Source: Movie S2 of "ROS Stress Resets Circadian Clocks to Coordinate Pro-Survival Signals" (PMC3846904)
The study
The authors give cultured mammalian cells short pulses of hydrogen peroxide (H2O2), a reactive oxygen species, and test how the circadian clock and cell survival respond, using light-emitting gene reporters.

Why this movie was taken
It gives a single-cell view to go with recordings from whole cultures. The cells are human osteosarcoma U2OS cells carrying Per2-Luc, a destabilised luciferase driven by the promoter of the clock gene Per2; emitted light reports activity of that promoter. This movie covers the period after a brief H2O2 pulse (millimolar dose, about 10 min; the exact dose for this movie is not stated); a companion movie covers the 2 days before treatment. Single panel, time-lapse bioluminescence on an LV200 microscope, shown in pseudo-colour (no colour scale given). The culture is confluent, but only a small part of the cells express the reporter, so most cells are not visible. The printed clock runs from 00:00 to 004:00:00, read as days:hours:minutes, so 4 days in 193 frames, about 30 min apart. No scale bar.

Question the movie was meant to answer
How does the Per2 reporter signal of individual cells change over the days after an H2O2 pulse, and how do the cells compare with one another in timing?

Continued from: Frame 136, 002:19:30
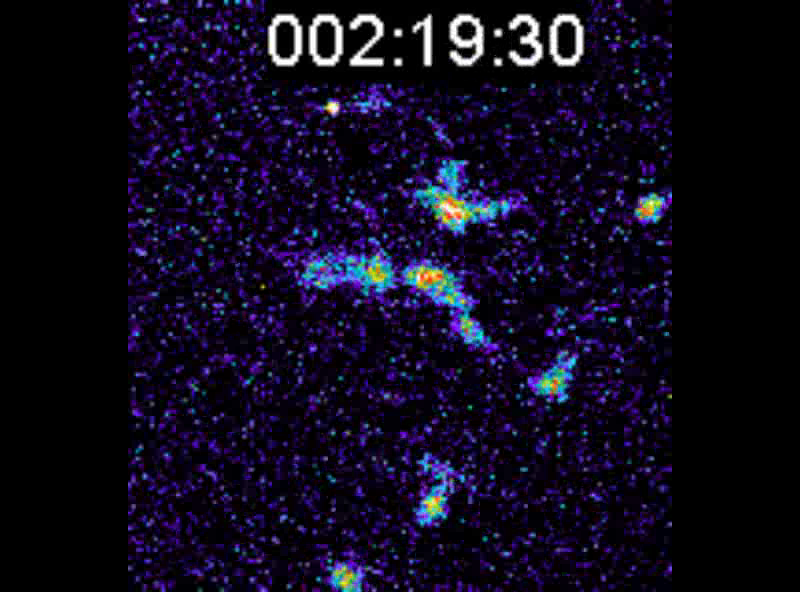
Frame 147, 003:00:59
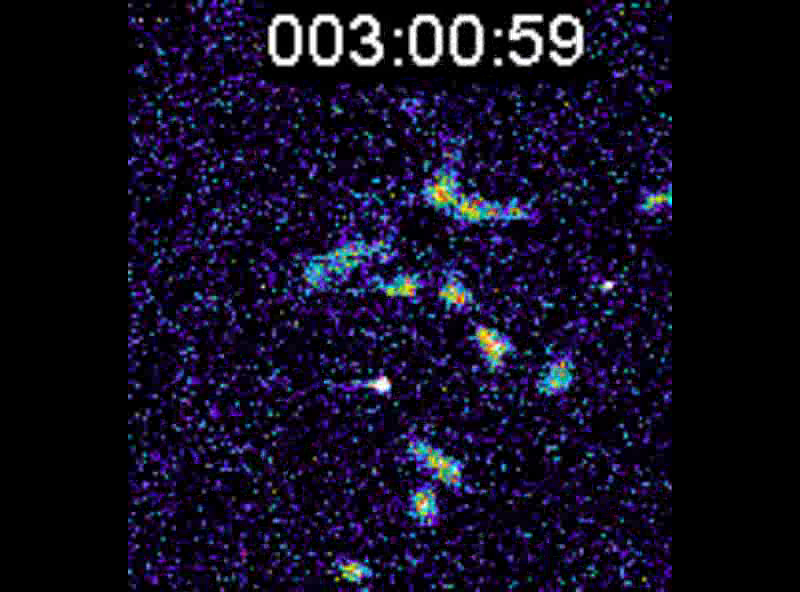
Most of these cells are moving down from their third Per2 crest, with repression by PER and CRY probably building again. The elongated central cell and the upper-cell body that came down to it stay high to about 72:00, then weaken by 73:00 as they draw out into a shared arc; their combined light falls by more than a quarter from 71:00, so thinning is not the whole cause. The right-hand cell of the former pair and the broad group keep a lower output. The lower part of the curved chain goes the other way: it compacts, detaches by about 68:30 and stays bright.

The thin, dim body above the late lower cell separates from it by about 71:00 and brightens, probably a late riser rather than a process.

In the chain, the bright elongated body next to the broad group resolves into two by 71:00 and a clear gap opens by 73:00. Their similar light and smaller size fit division, with luciferase shared between daughters. However, the left-hand body of the former pair joined the compact central cell here at about 50:00, so two of the chain's three bodies may simply be those cells parting; the third needs a division or a cell that was hidden.

The side cell touches the edge of the field, so its dimming cannot be read as clock phase.

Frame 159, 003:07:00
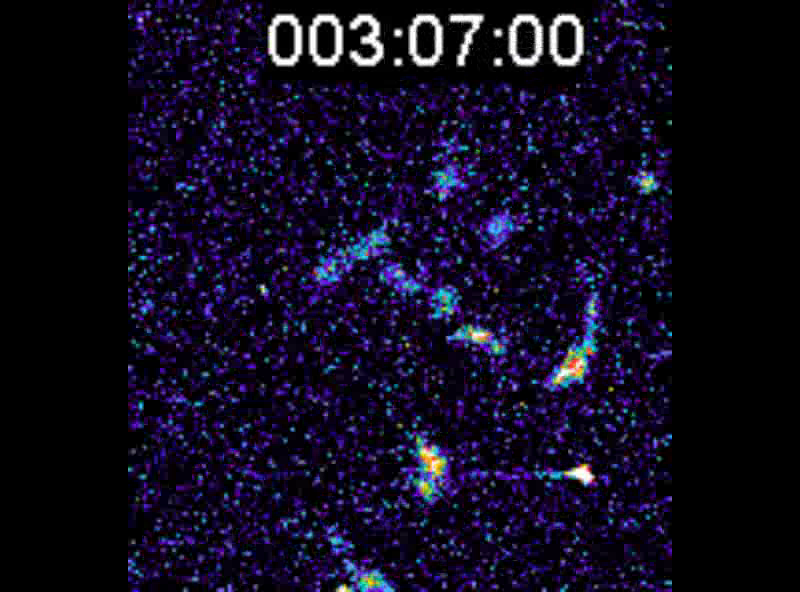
The cells are splitting further into opposite Per2 phases. The elongated central cell and the upper-cell body beside it fade steadily from 73:00 and part by about 74:30, together losing roughly two thirds of their light by 79:00, as expected if PER and CRY are repressing CLOCK-BMAL1. The two bodies that parted in the chain also dim together, compatible with shared phase but not proof of division. Their lower neighbour stays bright to about 77:00, then begins to lose light while reorienting, so its earlier gain was more than brief compaction.

The right-hand cell, probably that of the former pair, instead climbs from about 76:00 while extending a long process. Its total light roughly doubles by 79:00 even as it spreads, so transcription is probably rising again, about 28 hours after its rise from 47:00. The late riser among the lower cells also brightens as it gathers against its dimmer neighbour, and their combined light peaks near 77:00. The leftmost lower cell dips, then recovers at the field edge.

The side cell, again fully in view, weakens by 79:00 and is probably past its crest.

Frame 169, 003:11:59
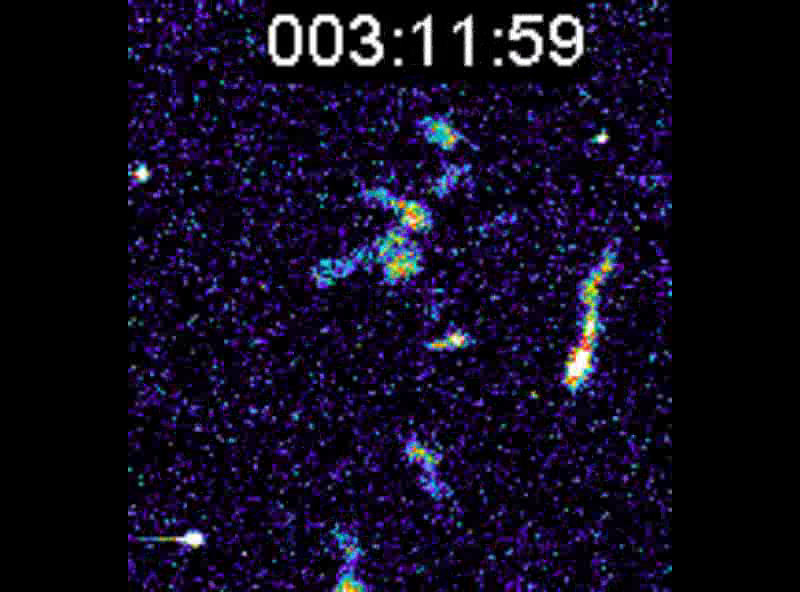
A fourth Per2 rise is spreading through part of the group, so some clocks are still cycling more than three days after H2O2. The right-hand cell keeps climbing, its body very bright by 82:30, while its process lengthens and also brightens; the whole cell's light has risen about fourfold since 76:00, so CLOCK-BMAL1 drive is probably increasing. The inner cell of the broad group strengthens from about 81:30 as it extends a second process. The neighbouring chain body moves up against it and brightens by 83:00. Overlap may add to that gain, but both remain bright at 84:00. A separate upper cell also emerges from near background.

Other cells go the opposite way. The late risers among the lower cells stretch and lose about 40 per cent of their combined light by 83:00, so they are past their crest and not merely thinner. The next chain body nearly vanishes while its formerly matching neighbour brightens, which weakens the shared-phase reading of that pair and gives no support for sisterhood. The bright cell below them keeps a bright core as it narrows, but its total light falls by about a quarter, so compaction is hiding a decline. The side cell is almost lost, and one interval cannot distinguish its trough from weakened output.

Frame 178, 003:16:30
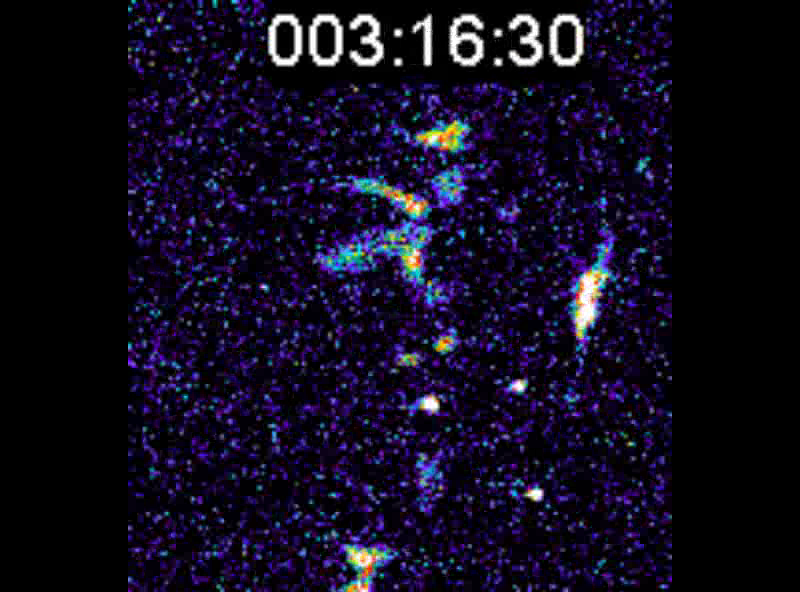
The fourth Per2 rise is reaching more cells while others keep falling, so the clocks remain scattered. The upper cell brightens gradually from 84:00 to 88:30 as it broadens into a wedge, which makes stronger CLOCK-BMAL1 drive likelier than compaction. The leftmost lower cell also becomes very bright, probably rising again, although it is moving back in from the field edge, which exposes more of it.

The right-hand cell stays intense as its body moves into its long process, which shortens. A thin tail trails behind at 87:00 to 88:00 and is nearly gone by 88:30, as in a migrating cell retracting its rear. With the cell gathering up, its extra brightness no longer demands more transcription.

The late risers among the lower cells fade further, as expected under PER and CRY repression. The bright cell below the chain dims from about 86:00 and resolves into two small, unequal bodies. Division, two separating cells or a thin invisible bridge could explain that; the falling light shows its earlier persistence has ended.

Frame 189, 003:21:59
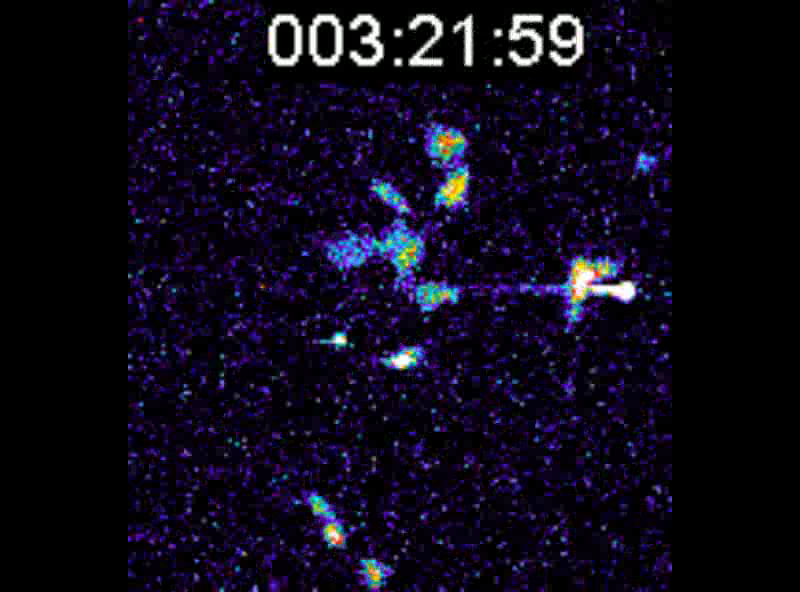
The fourth Per2 rise now reaches other slow cells while several early ones decline, so these clocks remain scattered nearly four days after H2O2. The dim body below the upper cell climbs from 88:30 to 93:00, its total light more than doubling, probably as CLOCK-BMAL1 escapes PER and CRY repression. A dim body just below the chain also rises, and the small isolated cell at the side reappears from about 93:00, probably the old side cell leaving a trough.

The inner cell of the broad group and its second process go the other way. Together they lose more than half their light even while shortening, and by 93:00 they form a small separate body, so this was one cell leaving the group and thinning cannot explain its loss; renewed repression is likelier. The bright chain body now against the broad group weakens only a little. The late risers among the lower cells sink into background by 94:00.

The right-hand cell gathers into a compact triangle, then extends two arms by 93:00, still bright although its total light is falling. The long line and knob through it at 94:00 are a detector hit, not a process.

Below the group, the two small bodies rejoin by 90:30, favouring one stretched cell over division. The leftmost lower cell moves further into view and resolves into two bodies, with their kinship unknown.

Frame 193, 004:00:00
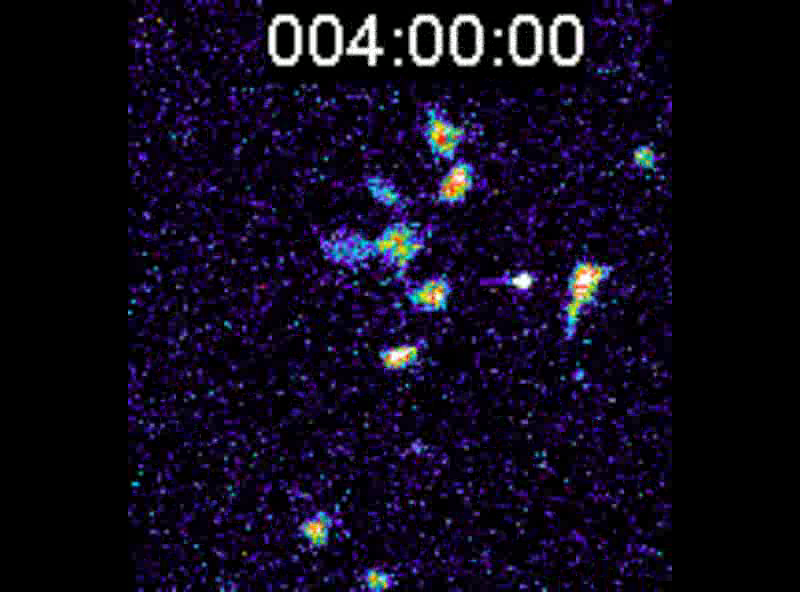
The Per2 promoter is still rising in several slow cells during these last two hours, although most others change little. The two small cells below the broad group gain about a third and more than half of their light. They draw in as they do so, but compaction alone would not raise a cell's total light, so CLOCK-BMAL1 drive is probably increasing. A small isolated cell, probably the side cell, gains about as strongly from near background; if so, its low was a trough rather than lost output. Background grain barely changes, so rescaling does not explain these gains. The dim body below the upper cell holds its late rise, and the inner cell that left the broad group stays weak, consistent with continued PER and CRY repression there.

Cell shape changes as well. The right-hand cell, still among the brightest, withdraws its upper arm and becomes a teardrop with a trailing tail, as in a migrating cell. The thin upper part of the leftmost lower cell shrinks toward its compact body, which suggests a retracting process rather than a separate cell.

Four days after H2O2, many reporter cells remain active and motile. Their early shared decline has given way to scattered phases, as expected of clocks drifting apart, but this movie alone cannot show that the pulse set their initial alignment.

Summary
In each U2OS cell, CLOCK-BMAL1 drives Per2 until PER and CRY accumulate and shut it off. Their degradation restarts the loop about daily, and the destabilised luciferase reports recent promoter activity. After the pulse, most reporter cells stayed bright or rose for 1 to 6 hours, then faded together, and the group was darkest at about 12:00. The Per2 promoter rebounded with onsets from about 12:00 to 28:00, yet most cells crested close together, near 30:00 to 33:00, and declined to a low near 46:00. The third rise began at about 47:00 in the leading cell and after 59:00 in the slow side cell, with crests from about 53:00 to 77:00. A fourth spread from about 76:00 to the end, while other cells fell. PER-CRY repression and its release probably produced these cycles, although neither protein was observed. Cells moved and reshaped throughout, which changes brightness; total light per cell is the safer guide. The near-blackout at 46:30 was a detection or display effect. Many cells were still emitting and motile at four days.

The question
The movie answers this partly. Individual cells show repeated rises and falls after H2O2. Successive rises are about 26 to 30 hours apart in the clearest cells, but the side cell has lows near 13:00, 55:00 and 90:00, intervals of roughly 42 and 35 hours. Single mouse fibroblasts in other work cycle in 22.5 to 27 hours (PMC3315561), and non-circadian transcription can mask the weak U2OS clock (PMC4090172), so not every swing here need be a clock cycle.

Timing is tightest after the pulse. Apart from the leftmost lower cell, most crests fall within a few hours near 30:00 to 33:00; the next crests span about a day. That supports alignment followed by drift. The pre-pulse companion movie shows the same cells less aligned: in its last hours the side, lower and left-hand cells were rising while the upper elongated cell had been fading since about 37:00. After the pulse that fading cell roughly doubled its light and then fell with the others. This supports resetting by the treatment, but many cells were already rising beforehand, and a medium-change control is still needed. Few cells, uncertain identities, display rescaling and saturation limit precise phases.

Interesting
First, the early maximum probably includes acute stress induction rather than only a clock crest. In mouse fibroblasts, a heat-shock pulse gives an HSF1-dependent Per2 surge and then circadian peaks at about 30 and 54 hours (PMC3168500), and the mouse Per2 promoter carries two heat-shock elements (PMC6250677); the crest at 30:00 to 33:00 here matches the first. Confidence is moderate. Mutating those elements in the reporter, or inhibiting HSF1, should lower the early maximum and blur the later alignment if so.

Second, touching or adjacent cells often took opposite courses, as when one chain body nearly vanished by 84:00 while its formerly matching neighbour brightened. This suggests weak local coupling, as in cultured mouse fibroblasts where none was detected (PMC3315561). Confidence is moderate for the divergence but low for the mechanism, because most neighbours are unseen. Tracking a nuclear marker in all cells and comparing phase with distance, at sparse and confluent densities, would test it.

Third, some bodies resolved into two, near 61:00 and 71:00, possibly dividing cells whose daughters inherit clock state. Confidence is low: separating cells look the same, a body from the former pair had joined the chain at about 50:00, and two small bodies at 88:30 later rejoined. A histone-fluorescent marker with lineage tracking would identify divisions and show how long sisters keep a shared phase.

